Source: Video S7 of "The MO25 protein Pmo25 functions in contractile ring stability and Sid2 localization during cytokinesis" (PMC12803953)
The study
The authors use mutants, live imaging and binding assays in Schizosaccharomyces pombe to ask what Pmo25, a conserved scaffold-type protein needed for cell polarity and division, does during cytokinesis.

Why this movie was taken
It is the mutant half of a pair; Video S6 shows the same marker in wild-type (pmo25+) cells. The cells carry the temperature-sensitive allele pmo25-35 and express Sid2 tagged with the yellow fluorescent protein mECitrine, shown in greyscale (brighter means more Sid2). Sid2 is an NDR kinase of the Septation Initiation Network; earlier work places it at spindle pole bodies (the yeast equivalent of centrosomes) and at the division site. Cells were grown at 25°C for about 36 h, shifted to 36°C for 4 h (the figure legend says 5 h), and imaged at 36°C. Single panel, many cells; each frame is a maximum projection of 9 planes 0.75 µm apart, every 2.5 min, with the clock running from 0 to 27.5 min. Scale bar 5 µm.

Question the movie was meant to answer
Where is Sid2 in pmo25-35 cells at 36°C, and how does its distribution change over time?

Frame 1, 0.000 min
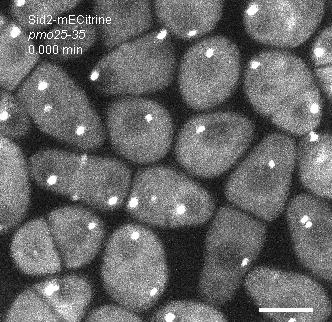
Sid2, with its partner Mob1, is the last kinase of the Septation Initiation Network (SIN). In earlier work it sits on spindle pole bodies, then late in mitosis also appears at the division site, where it promotes actomyosin-ring constriction and septum building (PMC3224761). Pmo25 is known to support the kinase Nak1 in the MOR pathway, which drives polarized growth through another NDR kinase, Orb6. The movie asks whether Sid2 still reaches the division site, and how long it stays, when Pmo25 is compromised.

After hours at 36°C, the cells are stubby or nearly round instead of rod-shaped, which fits lost polarity. Sid2 still loads onto spindle pole bodies: most cells carry one or two intense puncta above a diffuse cytoplasmic pool. One cell holds a close pair, probably poles that have just separated, while others have poles far apart, as in anaphase or later. In one elongated cell with distant poles, weaker Sid2 marks opposite sides of the cortex at mid-cell with a faint band between, as expected for a ring or septum seen from the side. In a rounded cell cut by the edge of the field, a hazy Sid2 streak lies in the cell's middle, possibly a ring or septum further along. So some Sid2 can reach the division site in this mutant. Other cells with two separated poles show little or none there, but a single frame cannot distinguish a recruitment defect from a different mitotic stage.

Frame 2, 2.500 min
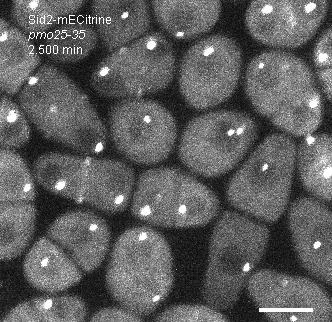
Mitosis is moving forward in several mutant cells, and one now begins to recruit Sid2 to its division site. In that cell the spindle poles, at opposite ends at the start, have moved back inward, as expected when the anaphase spindle disassembles, and faint Sid2 appears on both sides of the mid-cell cortex. This supports the idea that some cells without medial Sid2 were simply at an earlier stage. A neighbour is still in anaphase B: its poles go from about 5 to 9 µm apart without clear medial Sid2. In a third cell, one punctum has resolved into two, probably early mitosis. So spindle assembly and elongation still work with Pmo25 compromised.

The elongated cell that already had medial Sid2 keeps it at the same width, so no constriction is detectable. One septated daughter gains a bright pole punctum, but so do other cells, so a focus shift may explain it rather than new loading.

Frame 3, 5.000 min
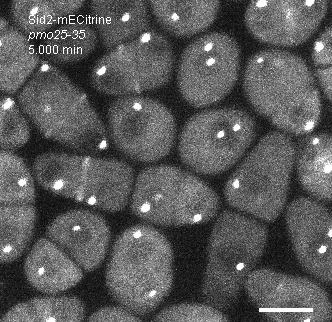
Sid2 arrives at the division site in a second cell, about when its anaphase spindle stops lengthening. The neighbour noted in anaphase B now holds its poles nearly steady at about 9 µm, and faint Sid2 marks the mid-cell cortex, clearly on one side and probably on the other. This order matches the late-mitotic, SIN-dependent recruitment known from wild type, so compromised Pmo25 does not abolish this step here.

In the elongated cell, medial Sid2 is now a more continuous band spanning the cell, and one pole has moved about 2.5 µm inward to lie beside it, as expected once the spindle has disassembled. The band shows little or no narrowing, so Sid2 may be spreading along a ring or early septum seen from the side. The cell that began recruiting earlier keeps its two cortical marks.

Two cells are entering mitosis: one's close poles part from about 0.8 to 1.6 µm, and another's elongated punctum resolves into two.

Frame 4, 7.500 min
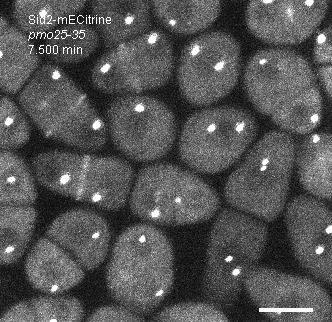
Sid2 builds up at the division site of the second recruiting cell as it leaves anaphase. Its poles, steady at about 9 µm a frame ago, are now about 6 µm apart, as expected once the spindle disassembles. Sid2 now clearly marks both sides of the mid-cell cortex, and on one side it extends inward as a short streak. That confirms the mark that was only probable before, and fits Sid2 following a ring or the earliest septum.

In the elongated cell, Sid2 may be starting to move inward. Its two brightest parts, about 3.5 µm apart near the cortex a frame ago, are now about 2.3 µm apart, although weaker signal still reaches both edges and the cell itself is no narrower. This would fit a ring beginning to constrict ahead of a septum, but one interval cannot settle it.

Early mitosis also proceeds: in two rounded cells the poles part from about 1.5 to 2.6 µm, and in two others a single punctum becomes a pair, probably newly separating poles.

In a central cell, by contrast, the poles draw together from about 5 to 2.5 µm without clear medial Sid2. Spindle collapse, or drifting nuclei after an earlier mitosis, could explain this.

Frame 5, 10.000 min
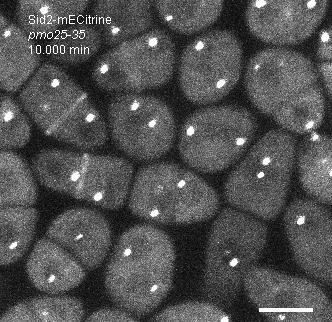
Sid2 now lines the whole division plane of the second recruiting cell. Its two cortical marks and short inward streak have become one thin line about 5 µm long, joining opposite sides of the cell, while the poles draw in from about 6 to 4.6 µm. The line is still brightest at both edges, so this is probably growing Sid2 occupancy around an unconstricted ring seen edge-on, or along a very early septum. In the elongated cell the brightest Sid2 lies nearer the middle again, its two strongest parts about 1.5 µm apart, with weaker signal out to the edges. That continues the inward shift, though a pole lying against the band makes its centre hard to read.

The cell that recruited Sid2 first no longer shows distinct cortical marks, only a diffuse haze between its poles.

Spindle elongation is accelerating in the two rounded cells noted earlier. Their poles part from about 2.7 to 4.7 µm and 2.7 to 4 µm, probably in anaphase B, with no medial Sid2 yet. Two younger spindles measure about 2.3 and 1.4 µm.

The central cell's approaching poles have moved apart again, to about 3.7 µm, and a faint boundary with unequal cytoplasmic Sid2 on its two sides lies between them. The cell is probably already septated, which favours drifting nuclei over spindle collapse.

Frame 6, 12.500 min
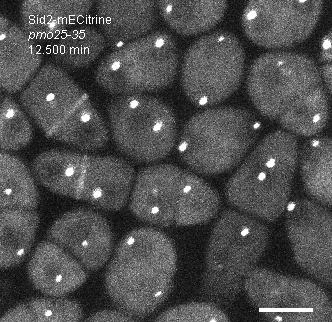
Sid2 is concentrating toward the centre of the elongated cell's division plane. Its two bright parts have merged into one broad central maximum and the edges have faded, while the cell stays about 4 µm wide. Over several frames this inward shift fits Sid2 following a constricting ring and growing septum, although no ring or wall marker reports either. In the second recruiting cell, Sid2 still lines the whole plane, strongest at the edges, as the poles relax to about 3.8 µm. In the rounded cell cut by the edge of the field, the medial streak seen since the start has faded to the cytoplasmic level.

Anaphase B drives the poles apart in two rounded cells. Their separations grow from about 4 to 6 and 4.7 to 7.1 µm, so these spindles lengthen by roughly 0.8 to 1 µm per minute, and the faster has poles at opposite cell edges. Neither shows clear medial Sid2 yet, in keeping with the recruiting cells, where it appeared only around the end of elongation. A younger spindle also extends, from about 2.3 to 3 µm, while the shortest barely changes.

The poles of another rounded body also part, from about 4.1 to 5.6 µm, but they were already about as far apart at the start, so drifting nuclei explain this better than anaphase.

In the central cell, the faint boundary still separates the two poles, as expected for a septated cell.

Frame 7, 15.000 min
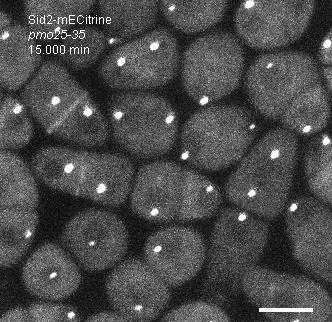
Two pairs of mutant daughters complete or extend physical separation. In one, a body that looked like a single cell with two poles has become two round, offset cells within 2.5 min. In the neighbouring pair, the daughters round up and pull apart along their contact. In fission yeast, turgor probably produces such sudden rounding once the septum is digested. The first pair must therefore have been septated already, which supports reading its moving poles as drifting nuclei.

Sid2 is leaving the elongated cell's division site: after concentrating toward the middle, its band has dropped to a faint central trace. The poles stay bright, which argues against a general focus loss, and the preceding inward shift fits release as the septum closes. The second recruiting cell keeps its line, but its brightest parts now lie inside the edges, a first hint of the same inward movement.

Two spindles lengthen quickly, from about 3 to 4.8 and 1.6 to 4.2 µm, probably in anaphase B, while the longest levels off near 7 µm, still without clear medial Sid2.

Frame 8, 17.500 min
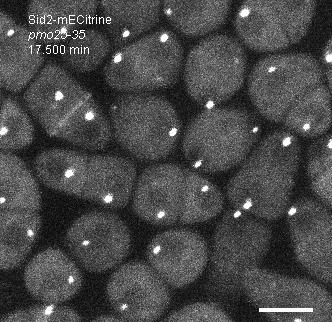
Sid2's departure from the elongated cell's division site now looks real. Its medial trace has gone into the background, leaving a faint boundary between daughter compartments, while both poles stay bright and drift from about 3.5 to 4.3 µm apart. A boundary is also visible in the rounded cell cut by the edge of the field, close to where its medial Sid2 streak had been, so that cell probably septated too. The second recruiting cell still holds Sid2 in a straight line about 5 µm long that reaches both edges, probably along a septum, so departure follows each cell's own timing.

Anaphase B continues rapidly in a rounded cell whose poles go from about 4.2 to 6.9 µm, with no clear medial Sid2. The first recruiting cell's poles also part, from about 3.4 to 4.7 µm, but it left anaphase long ago, so this is nuclear drift. A faint spot near its cortex lies away from the earlier division plane and is probably not recruitment. The longest spindle's poles fall back slightly, to about 6 µm, still without medial Sid2.

One anaphase cell's pole dims sharply while its partner stays bright. Sid2 may be leaving one pole, but in so round a cell the pole may have moved outside the imaged depth.

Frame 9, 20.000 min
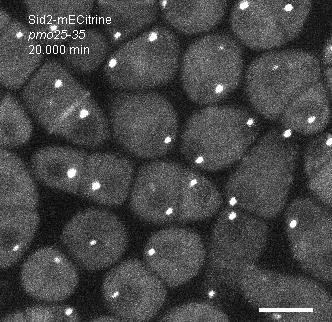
Sid2 is moving inward at the second recruiting cell's division site after about 10 minutes spanning the full plane. The outer parts of its line fade, leaving a brighter central streak roughly 2.5 µm long, while both poles stay bright. The elongated cell's band passed through a similar central stage before it disappeared, so Sid2 probably follows a constricting ring and growing septum inward. The edges still carry faint signal, so uneven loss or tilting of the plane is also possible.

The rounded cell in anaphase B slows, its poles going from about 6.9 to 8.1 µm apart, still without medial Sid2. The cell with the longest spindle earlier also lacks it, although its poles have stopped separating. The spot near the first recruiting cell's cortex did not persist, as expected if it was not recruitment.

In the elongated cell, the poles approach to about 2.5 µm across the boundary without Sid2 returning, as expected for drifting daughter nuclei. In a cell with dim cytoplasm, whose poles first parted at 7.5 min and then showed only one, a second punctum abruptly appears about 7.5 µm from the first. If it is that cell's other pole, poles can enter and leave the imaged depth, weakening the case for selective Sid2 loss in the anaphase cell whose pole dimmed.

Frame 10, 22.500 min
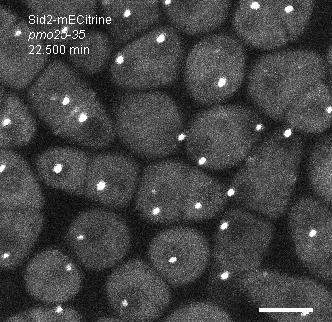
Sid2 has almost left the second recruiting cell's division site. Its plane-spanning line of about 5 µm, then a streak near 2.5 µm, is now a faint patch about 1 µm across, between poles that have drawn in from about 3.6 to 2.2 µm. Loss from the edges toward the centre favours Sid2 following ring and septum closure inward, as in the elongated cell, but without a ring or wall marker, uneven dissociation could look the same. Medial Sid2 has lasted about 17 minutes here, and the elongated cell has not regained its own.

The cell with the 8 µm spindle has stopped elongating, its poles now about 7.6 µm apart. Faint marks on opposite sides of its mid-cell cortex may be first recruitment, about 15 min after its poles separated, but they barely exceed the background.

The dim-cytoplasm cell's two puncta draw together from about 7.5 to 4.6 µm, as after spindle disassembly, supporting the distant punctum as its second pole; it shows no clear medial Sid2.

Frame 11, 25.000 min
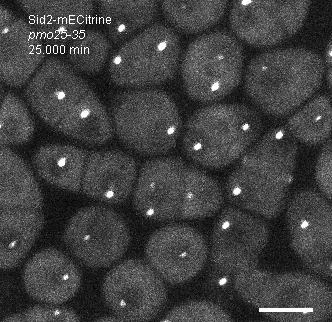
A third mutant cell is probably now recruiting Sid2 to its division site as it leaves anaphase. Its poles, 7.6 µm apart a frame ago, have drawn in to about 6.5 µm, and the doubtful pair of marks on opposite sides of the mid-cell cortex persists, one of them clearly stronger. This repeats the order seen in the second recruiting cell, though the signal is still weak. The neighbouring cell's poles relax further, from about 6.1 to 4.8 µm, without clear medial Sid2 more than 20 min after they first separated, so recruitment there is late, brief or too faint to detect.

The second recruiting cell has lost its last central patch, so its medial Sid2 lasted about 17 to 20 minutes. Its pole signals persist on either side of a faint boundary, consistent with septum closure.

Elsewhere, a septated pair abruptly separates: a gap opens along the contact and both daughters round up, as expected when the septum is digested under turgor.

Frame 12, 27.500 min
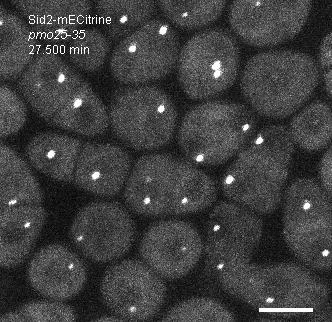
Late-mitotic nuclei keep relaxing inward after their spindles disassemble, but Sid2 does not build up further at the division site. In the third cell, the poles draw in from about 6.5 to 4.6 µm, yet the two weak cortical marks have not joined into a line and neither is now distinct. Recruitment there was at most brief and weak, or has slipped out of view. The dim-cytoplasm cell's poles also approach, to about 3.5 µm, without clear medial Sid2.

In a rounded cell that went through anaphase B around 10 to 12.5 min, a bright punctum and a fainter one about 2.7 µm apart give way to two bright puncta only 0.8 µm apart. A second mitosis so soon is unlikely; these are probably its two daughter poles, brought close in projection as the nuclei drift together, with no medial Sid2 or visible septum between them. Several puncta elsewhere vanish while others appear, probably as poles move through the imaged depth.

Sid2 has not returned to the septated cells. Overall, Sid2 still loads onto poles and can reach the division site in pmo25-35 cells, but medial signal is weak and variable. Whether its level or duration is abnormal has to be judged against wild-type cells.

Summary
Sid2, the terminal SIN kinase, sits on spindle pole bodies and normally reaches the division site late in mitosis to promote ring closure and septum building. In these rounded pmo25-35 cells it stays on the poles throughout, and spindles still work: one goes from a barely resolved pole pair at 7.5 min to about 8 µm at 20 min, then its poles relax inward. The elongated cell carries medial Sid2 from 0 min; its brightest parts move from the cortex to the centre between 5 and 12.5 min, then the signal is lost by 17.5 min and a boundary appears. A second cell recruits Sid2 from about 5 min as anaphase ends, lines its division plane by 10 min, then loses the signal from the edges toward the centre by 22.5–25 min. A rounded cell at the edge of the field holds a hazy medial streak until about 10 min and later shows a boundary. Other cells finish spindle elongation with weak or undetectable medial Sid2. Older septated pairs separate around 15 and 25 min, so some mutant cells complete division.

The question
Largely answered for these cells. Sid2 occupies spindle poles at all times and can move to the division site after anaphase, but there it is weaker and less reliable than in wild type. In Video S6, four wild-type cells whose poles part at about 5 min all carry medial Sid2 by 20 min, and their lines brighten and persist to 27.5 min, standing out from the cytoplasm about twice as strongly as the best mutant lines. In the mutant, of five cells whose poles separate during the movie and can be followed, one gains only faint, passing marks 15–17.5 min later, and four show none clearly 17.5–25 min later. Medial Sid2 lasts about 17–20 min in the second recruiting cell and at least 15 min in the elongated cell, whose start was missed. Wild-type loss is not filmed, so duration cannot be compared. Few cells, tilted division planes in round cells, bleaching and unknown display scaling limit the comparison, and there is no ring or septum marker.

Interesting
1. In one rounded cell, poles that parted to about 6 µm by 12.5 min lie 0.8 µm apart at 27.5 min, with no medial Sid2 or visible septum. This favours two nuclei drifting together after failed or delayed cytokinesis. Moderately sure, since projection hides depth. Test: nuclear-envelope and tubulin markers, followed longer.

2. The cell with faint cortical Sid2 at 2.5–7.5 min has no distinct marks from 10 min, only a diffuse haze between its poles, and no visible boundary at 27.5 min. Sid2 recruitment may be aborted, or the plane may be tilted. Low confidence. Test: Sid2 with a myosin ring marker and a septum stain.

3. Some septated cells, including the central one and the pair that has separated at 25 min, have clearly unequal compartments. Lost polarity may misplace nuclei or rings. Moderately sure of the asymmetry, not its cause. Test: measure daughter volumes in 3D and track Mid1 and nuclear position against wild type.

